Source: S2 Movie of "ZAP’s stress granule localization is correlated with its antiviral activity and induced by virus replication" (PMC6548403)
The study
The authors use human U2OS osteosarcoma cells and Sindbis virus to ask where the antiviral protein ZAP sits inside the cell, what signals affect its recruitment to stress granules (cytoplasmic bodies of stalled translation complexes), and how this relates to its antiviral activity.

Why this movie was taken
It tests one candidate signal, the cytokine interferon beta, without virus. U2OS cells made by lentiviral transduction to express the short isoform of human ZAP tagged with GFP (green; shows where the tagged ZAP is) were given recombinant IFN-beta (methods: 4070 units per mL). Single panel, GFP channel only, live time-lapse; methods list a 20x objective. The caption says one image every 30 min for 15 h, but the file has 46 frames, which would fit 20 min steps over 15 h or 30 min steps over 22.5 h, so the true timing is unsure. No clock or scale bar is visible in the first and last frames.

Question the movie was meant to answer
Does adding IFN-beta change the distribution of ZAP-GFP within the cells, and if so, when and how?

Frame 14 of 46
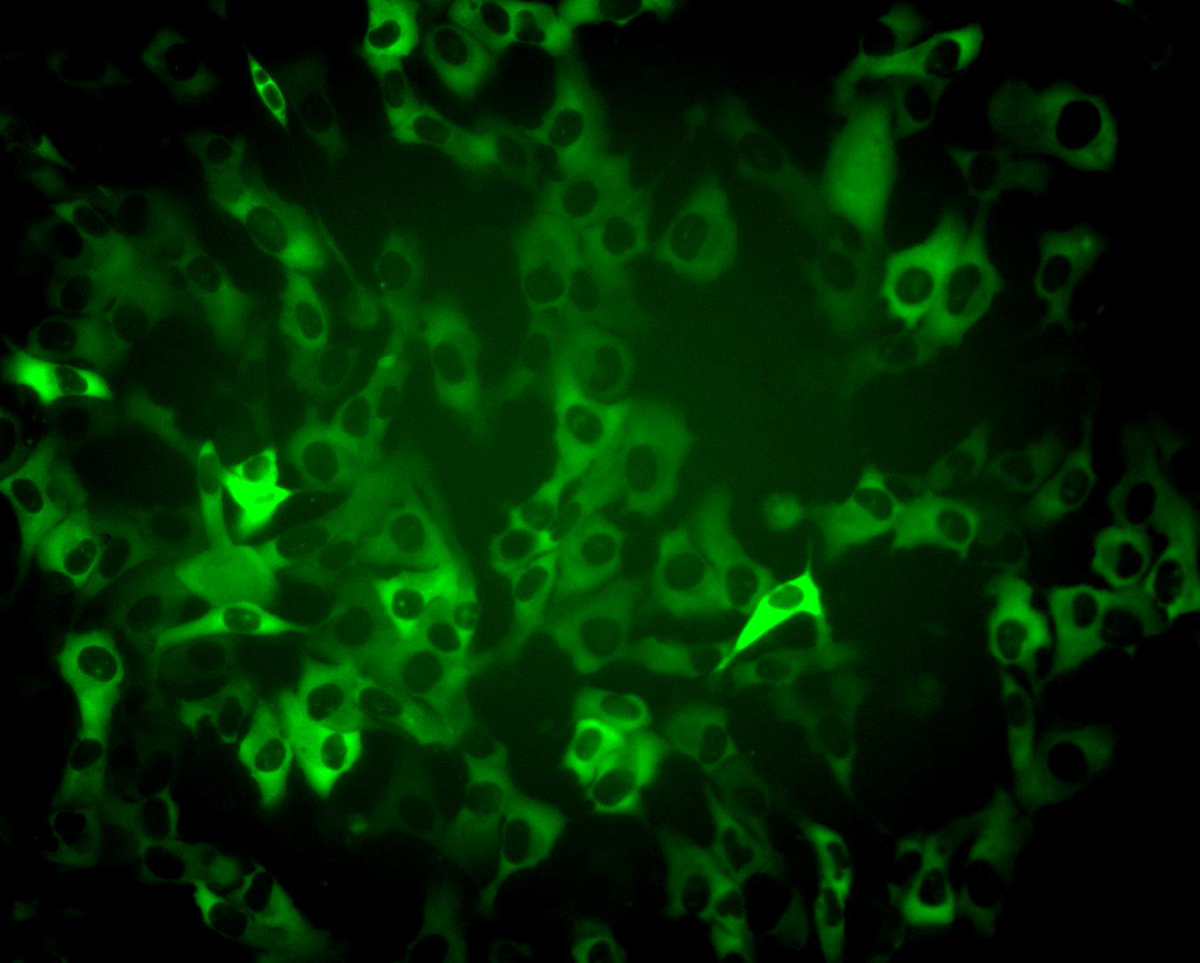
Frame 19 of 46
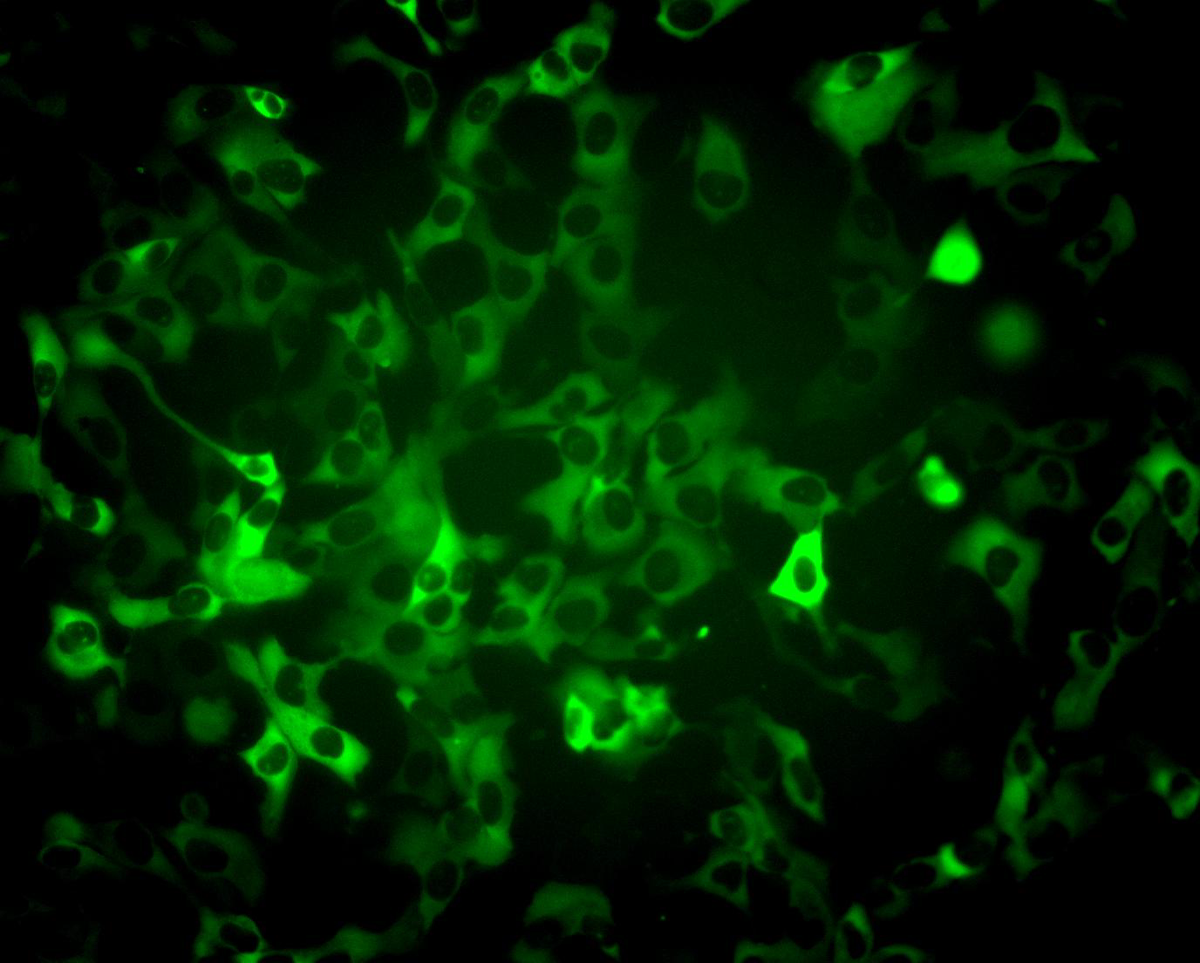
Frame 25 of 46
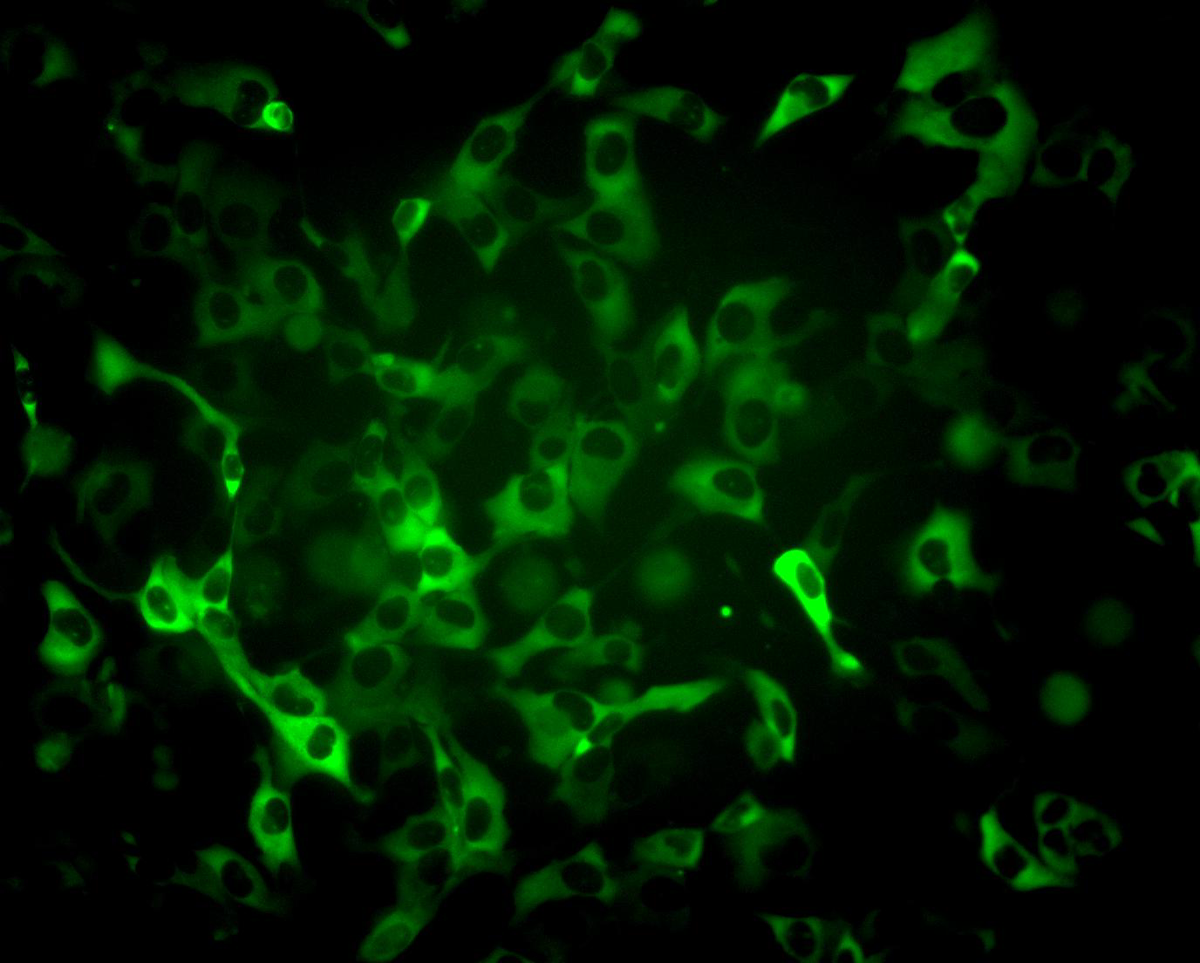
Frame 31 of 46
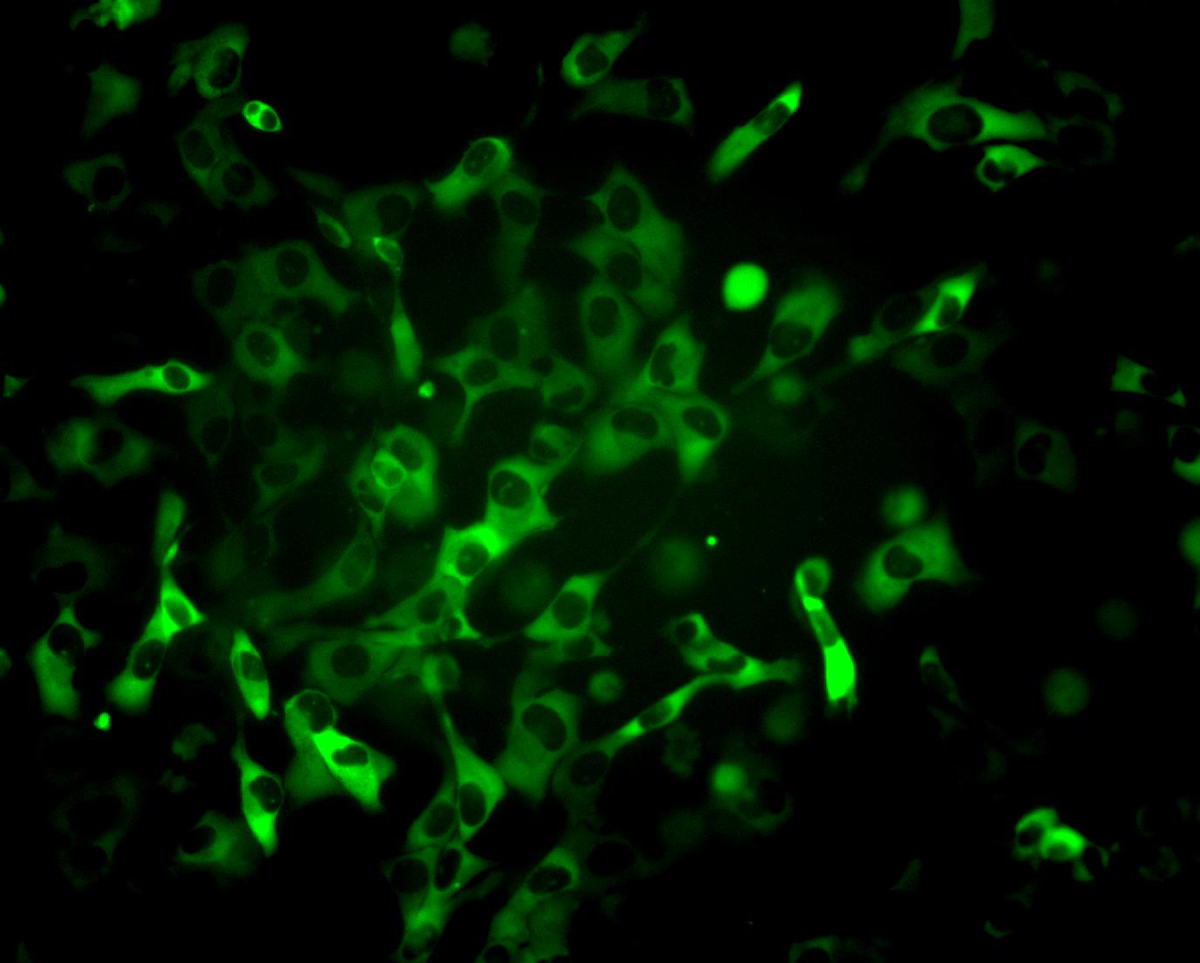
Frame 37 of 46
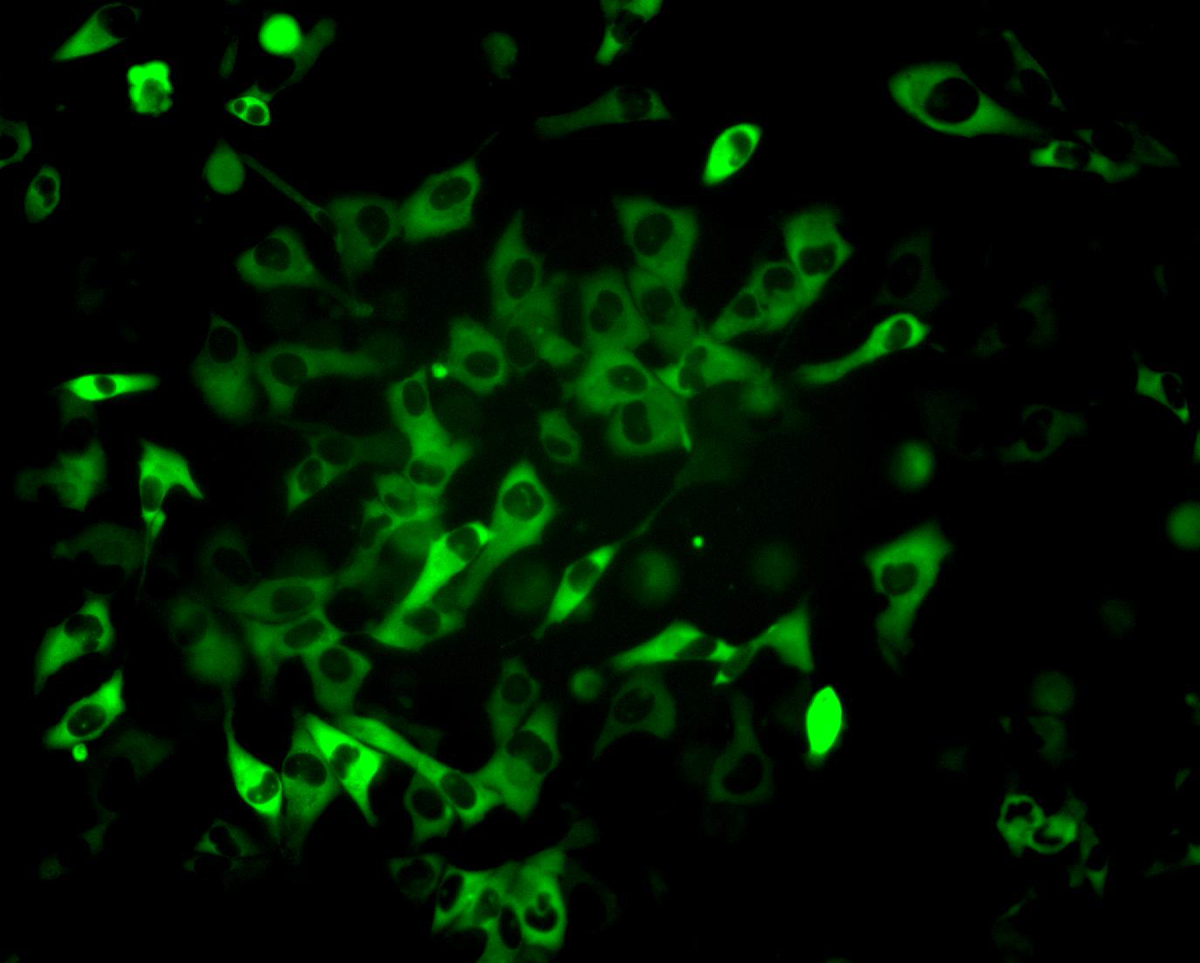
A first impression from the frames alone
A cell that abruptly loses its ZAP leaves a speckled ghost, which may reveal a retained ZAP pool. Seen: the broad cell is bright and even at frame 22. By frame 24 a faint rounded remnant with small speckles occupies its place, still traceable in frames 25, 26, 28 and 29. Known: membrane rupture releases soluble cytosolic protein but leaves material bound to cytoskeleton, RNA or organelles, much like detergent extraction. Inference: the speckles could be ZAP in small RNA granules or aggregates that the bright diffuse pool normally hides. This bears on the movie's question, since absence of visible granules would not mean absence of bound ZAP. Autofluorescent lysosomes, vesicles formed during death, or a dim cell uncovered underneath would also fit.

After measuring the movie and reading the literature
One dying cell leaves a dim speckled ghost
One unusually large glowing cell loses most of its tagged antiviral protein between two frames and leaves a dim disc with lasting specks, most simply read as leaky cell death; the movie cannot show whether the specks contain the protein.

What cannot be tested comes first. There is no membrane dye, no transmitted light and no untreated or GFP-only movie. The cause of the loss and the content of the specks are therefore inferred, and nothing here tests an interferon effect.

The event itself is real, in one cell. A broad, bright ZAP-GFP cell is intact at frame 23, not merely 22, and dim at frame 24. Mean grey falls from 206 to 69 and then 42, with 10-17% of the corrected signal left by frames 25-28. The lost light does not reappear within 130 pixels. Splicing, saturation, drift and a focus jump do not explain it.

What remains is a disc about 52 pixels wide with two small specks and a clump. From frame 25 to 29 the central speck and clump keep their contrast, while the upper-right speck weakens. Later identities are unsure.

The simplest biology is leakage from a dying cell. The cell was already abnormal: very large and without a dark nucleus. An inner ring about 55 pixels wide, seen by eye but not resolved by line profiles, suggests that the disc is its oversized nucleus. This is inference.

The comparison is mixed. Four other cells dim abruptly; by eye none is speckled from the start and one becomes so late. One of the four may simply have gone out of focus. Automatic contrast in another overlaps the ghost's values, probably through neighbouring edges. The broad cell also lacked the rounding or blebbing seen in the others.

Was a bound ZAP pool hidden by the bright one? For small specks, probably not: added artificially to the intact cell, they beat every native interior maximum in 83-97% of trials at frames 20-23. The broader clump did so in only 5-17%, so it could have been hidden. Autofluorescent lysosomes, vesicles or aggregates made during death remain as good or better.

The paper cites S2 Movie only to say that interferon beta does not send ZAP to stress granules. None of its six main figures, nor S1 and S2 Figs, shows this experiment. The ghost does not challenge that claim.

Rupture releasing cytosolic protein is established (PMC10987646), permeabilising live U-2 OS cells to see retained granules is a published method (PMC12013489), and ZAP-S granules in unstressed cells are reported (PMC4441479). What is left is one uncontrolled cell: a sound observation of an ordinary event, with the proposed hidden pool at about 7%.

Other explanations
(a) A dim cell uncovered when the bright one detached, about 12%. For: detached blurred cells exist in the field, and floating away would also remove mass. Against: matching site and size, adherent, no dark nucleus, fades. (b) Specks are ZAP bound in RNA granules before death, about 10%. For: ZAP-S granules occur in unstressed 293T cells (PMC4441479). Against: specks of the measured size and strength added to the intact cell exceeded every native interior maximum in 91%, 97%, 96% and 83% of 150 trials at f20-f23 (one edge-like maximum excluded at f22), so small specks should have been visible. In the rival's favour: the broader clump, tested the same way, exceeded the native maximum in only 5-17%, so a clump could have been hidden. (c) ZAP aggregated during death, about 25%. (d) Autofluorescent lysosomes, vesicles or debris, about 50%; dim living cells rarely showed such a clump, which counts mildly against. (e) Display, bleaching or splice artefact, under 3%. Rivals b-d concern the specks only and leave about 15% unassigned.

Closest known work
Nearest for the event: PMC10987646 (passages opened), where NINJ1-dependent rupture releases cytosolic proteins from dying cells; differs in cell type, trigger and readouts (dyes, LDH, proteomics). Nearest for the idea: PMC12013489 (passages opened), permeabilising live U-2 OS cells and examining what granules remain; same cell type and logic, but controlled and without ZAP. PMC4441479 (passages opened): GFP-tagged ZAP-S in granules of unstressed 293T cells. PMC8568172 (passages opened): ZAP-L but not ZAP-S in the membrane fraction of HEK293T cells, so a membrane-held pool is not expected for this isoform. What is left as new: one uncontrolled cell with specks of unknown content.

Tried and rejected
Splice, saturation, drift and a focus jump: rejected. Division: rejected, no daughters. Movement nearby: rejected by the mass budget. Whole-field speck search: mainly nuclear dots, debris and cell edges, so not a clean autofluorescence control. Automatic speck contrast in the four comparison cells: 4.3-7.2 at (660,589); 4.2-5.2 then 11.4 at (663,837); 3.0-4.2 then 12.4 and 8.4 at (121,134); and 8.6-12.2 at (229,669), which overlaps the ghost's values. That goes against calling the last one smooth; it looks smooth by eye, and its tracker drifted onto neighbours, so edges may explain the value. The tracker is not reliable enough to rank ghosts. A second broad cell near (850,130) showed no ghost, but its identity after f16 is unsure. S1 detector found divisions, not lysis, so its negative carries little weight.

